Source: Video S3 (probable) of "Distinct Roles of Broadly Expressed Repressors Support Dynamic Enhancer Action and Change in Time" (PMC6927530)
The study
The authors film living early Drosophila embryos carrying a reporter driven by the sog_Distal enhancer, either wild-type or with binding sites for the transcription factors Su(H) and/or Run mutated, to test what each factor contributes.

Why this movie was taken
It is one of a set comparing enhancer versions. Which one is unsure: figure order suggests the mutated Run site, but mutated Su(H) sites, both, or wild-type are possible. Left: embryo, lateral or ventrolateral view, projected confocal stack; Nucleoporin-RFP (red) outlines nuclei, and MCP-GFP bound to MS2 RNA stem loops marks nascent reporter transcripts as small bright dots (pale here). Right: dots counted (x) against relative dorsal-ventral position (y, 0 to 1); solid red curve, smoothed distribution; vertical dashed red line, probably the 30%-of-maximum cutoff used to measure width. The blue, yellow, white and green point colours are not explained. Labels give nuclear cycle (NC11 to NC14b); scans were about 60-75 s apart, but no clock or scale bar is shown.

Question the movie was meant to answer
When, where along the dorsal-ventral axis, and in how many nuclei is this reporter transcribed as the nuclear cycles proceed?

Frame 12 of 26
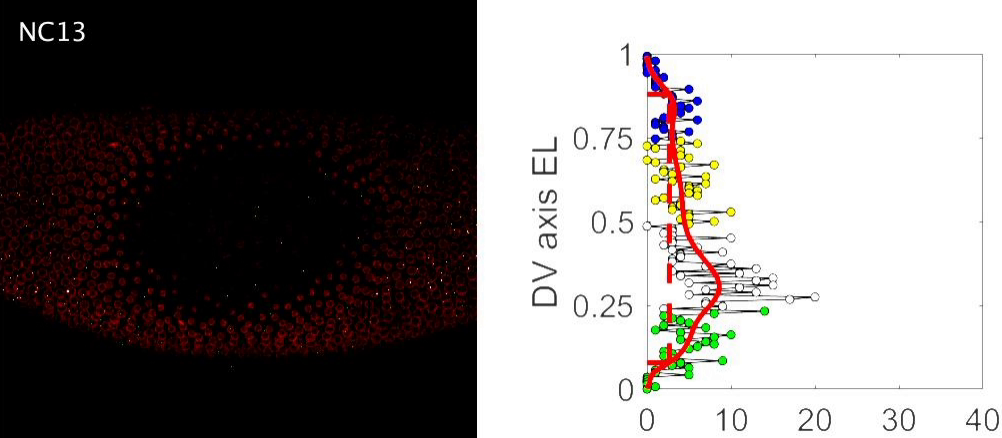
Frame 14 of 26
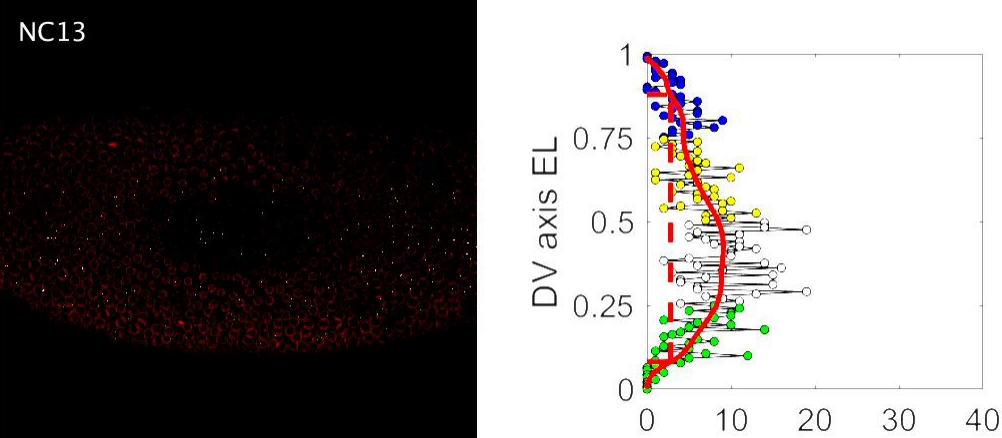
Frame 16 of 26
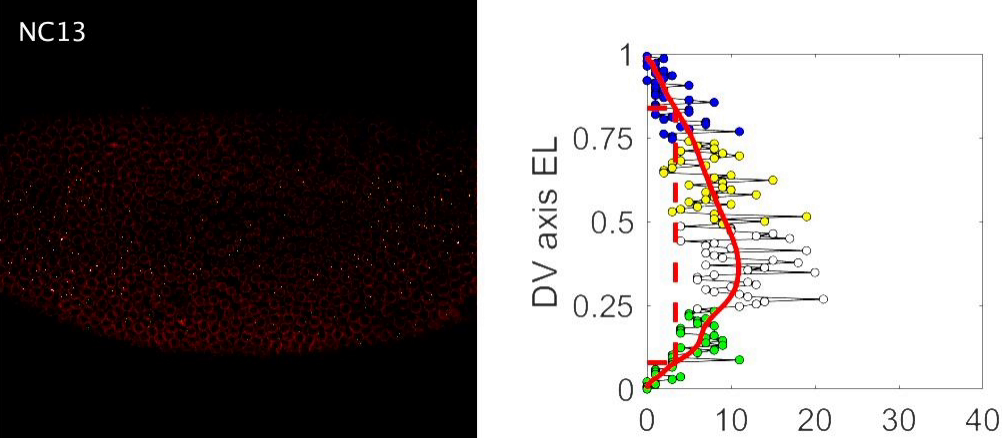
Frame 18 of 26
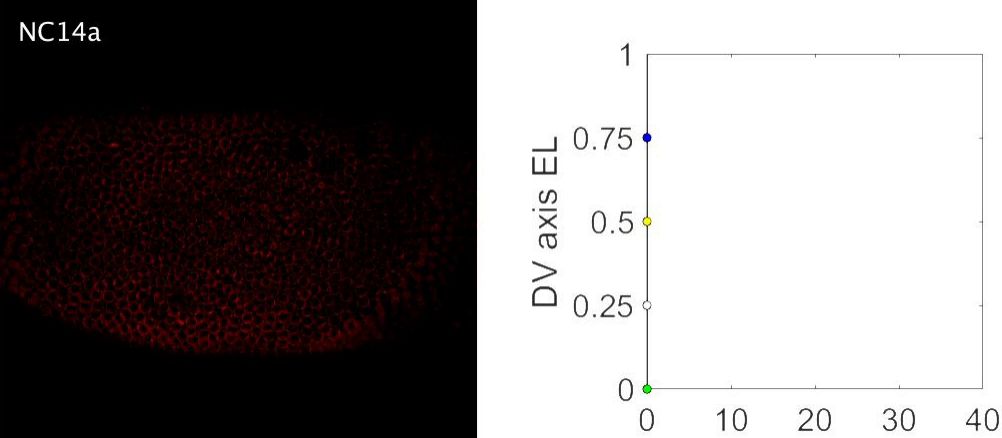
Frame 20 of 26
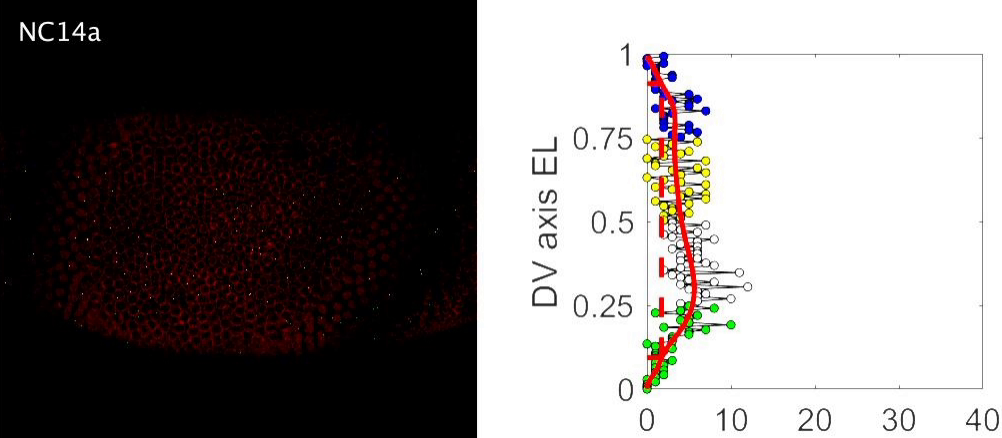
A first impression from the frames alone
The reporter restarts at a different DV position after the NC13 division, in one step rather than by drift. Seen: frames 12 and 23-26 are at similar mitotic stages, with daughters at both ends firing and the centre still dividing. Frame 12 peaks near 0.31, but frames 23-26 peak near 0.55-0.6. In frames 20-21 the fading NC13 pattern still peaks near 0.3; frame 22 is flat, and frame 23 already peaks near 0.57. Sampling only the end nuclei therefore cannot by itself explain the shift. Counts at 0.5-0.7 also rise above NC13 values, so loss of ventral activity is not enough. Established: mitosis clears polymerase, and Snail represses sog ventrally. Inference: mitosis may act as a reset, after which ventral loci do not re-engage while lateral loci restart more strongly. Rotation inside the vitelline membrane during the division remains possible.

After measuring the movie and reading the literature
Reporter's dorsal shift begins before the nuclear division
In this one fly embryo the nuclei using the reporter lie further dorsally after the thirteenth cycle's division than early in that cycle, but at the embryo ends most of the move was already present before the division, so a one-step reset by division is not supported, although a smaller step cannot be excluded.

The reporter marks nuclei transcribing from the sog_Distal enhancer, here most likely with its Run site mutated. The first reader saw the pooled curve peak near 0.3 of the dorsal-ventral axis in NC13, then near 0.6 after NC14 restart, and proposed that mitosis resets the pattern in one step. The decisive tests, lineage tracking, a Snail marker and more embryos, cannot be made here; everything below is one embryo.

The jump in the plotted curve is real: 0.36 at frame 22, 0.60 at frame 23. The shift between equivalent stages is real too: at the embryo ends the median dot moves from 0.336 in frames 12-13 to 0.516 in frames 23-24. Nuclear texture at the right end and bottom registers within two pixels across the division, arguing against rotation; the left end is less reliable.

The timing does not fit one step. End-region dots had already moved by 0.130 (0.073 to 0.202) by frames 16-17, before division. Across the division the median changes by 0.051 (-0.016 to 0.109), and the fraction of ventral dots goes from 0.36 to 0.32. It then falls to 0.18 in frames 25-26, after restart. A step up to about 0.11 is therefore allowed. Nor is the NC13 change a smooth drift: much of it falls between frames 13 and 14, with a weak trend afterwards.

Why does the curve jump? At frame 16 the ends hold two humps, near 0.37 and 0.59, and blanking the middle, as mitosis later does, moves the pooled peak to 0.59. The same blanking does nothing to frame 17, so this is a partial explanation. Omitted frames may sharpen the change.

In 0 of 3 other informative movies does the peak step dorsally at this division. The probable Su(H)-site mutant moves dorsally inside NC13, restarts ventrally, and moves again in NC14; probable wild type and double mutant do not shift dorsally.

Figure 4D plots NC13 and NC14b for the Run-site mutant, including the dorsal NC14b peak, without comment that I found. Snail repression of sog ventrally is established, and ventral nuclei of the endogenous gene restart after mitosis and are then repressed. Mitosis-assisted Snail repression was proposed in 2016; I could not open that paper.

The shift is seen and already plotted; the one-step mitotic reset is not supported; the cause is untested.

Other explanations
1. Mitosis resets the pattern and ventral loci fail to re-engage (about 20% as a real contributor). For: ventral dots per frame fall 28 to 20 across division; the interval allows a median step up to 0.11; mitosis-assisted Snail repression is published (cited). Against: most of the end-region shift precedes division, and the probable delta-Su(H) movie restarts ventrally after division and shifts in interphase.
2. Rotation inside the vitelline membrane (under 5%). Against: a quarter axis would be about 60 pixels; nuclear texture at the right end and bottom registers with dy 0 to 2 from frame 17 to 23, 24, 25 and 26, and the left end with dy 0 from 16 to 26; a synthetic 40-pixel shift was recovered as 35-38. Weak points: correlations are only 0.3-0.5, and left end 17 to 23-26 was poorly determined (0.20-0.28, with scattered dy). The fixed debris spot may lie on the membrane.
3. Pure end-sampling artefact (about 5%). Against: the ends-only difference between frames 12-13 and 23-24.
4. Bleaching, focus or threshold (under 5% as main cause). Red signal falls, but dot brightness by zone is fairly stable (below 0.4: 49-51 in frames 12-13 v 43-49 in 23-26; 0.5-0.7: 39-47 v 36-38).
5. Omitted frames sharpening a gradual change (likely contributor): 26 frames here against about 61-65 stated, and the NC13 curve in Figure 4D peaks near 17, above the movie's maximum of 11.

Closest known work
Nearest paper opened: PMC11993255, live endogenous sog. Same: Snail represses sog ventrally and expression narrows to lateral regions before gastrulation; ventral nuclei reactivate after mitosis in NC14 and later reach a repression breakpoint. Differs: loss comes within interphase after restart; no Run-site mutant. Left as new here: only that in one probable delta-run embryo the end-region shift is already present in NC13.
PMC4949323, Esposito et al. 2016, Mitosis-associated repression in development: tried, not in the open collection. From memory, and as cited in PMC11993255: Snail target reporters are refined in the mesoderm after mitosis. Same mechanism as the first reader's; a lead, not a test.
PMC11545809 (opened): live sog_Distal with and without Su(H) sites, region-specific effects; burst kinetics, not a peak step.
PMC12610212 (opened): predicts DV distribution of sogD active nuclei, NC13 to NC14, wild type and delta-Su(H); stage averages, no delta-run.
PMC12402238 (abstract only): live Snail-mediated repression of snail.

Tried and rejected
First detector counted the white plot border at the right edge as dots; excluded in checks. First right-end registration was inflated by that border; redone in a check. Frame 7 is unusually bright in red and gives hundreds of weak false detections, so NC12 was not used as evidence. My first label, artefact, was withdrawn: the masking test that supported it worked in 1 of 2 late NC13 frames. Lineages were not tracked: scan spacing and omitted frames do not allow it.

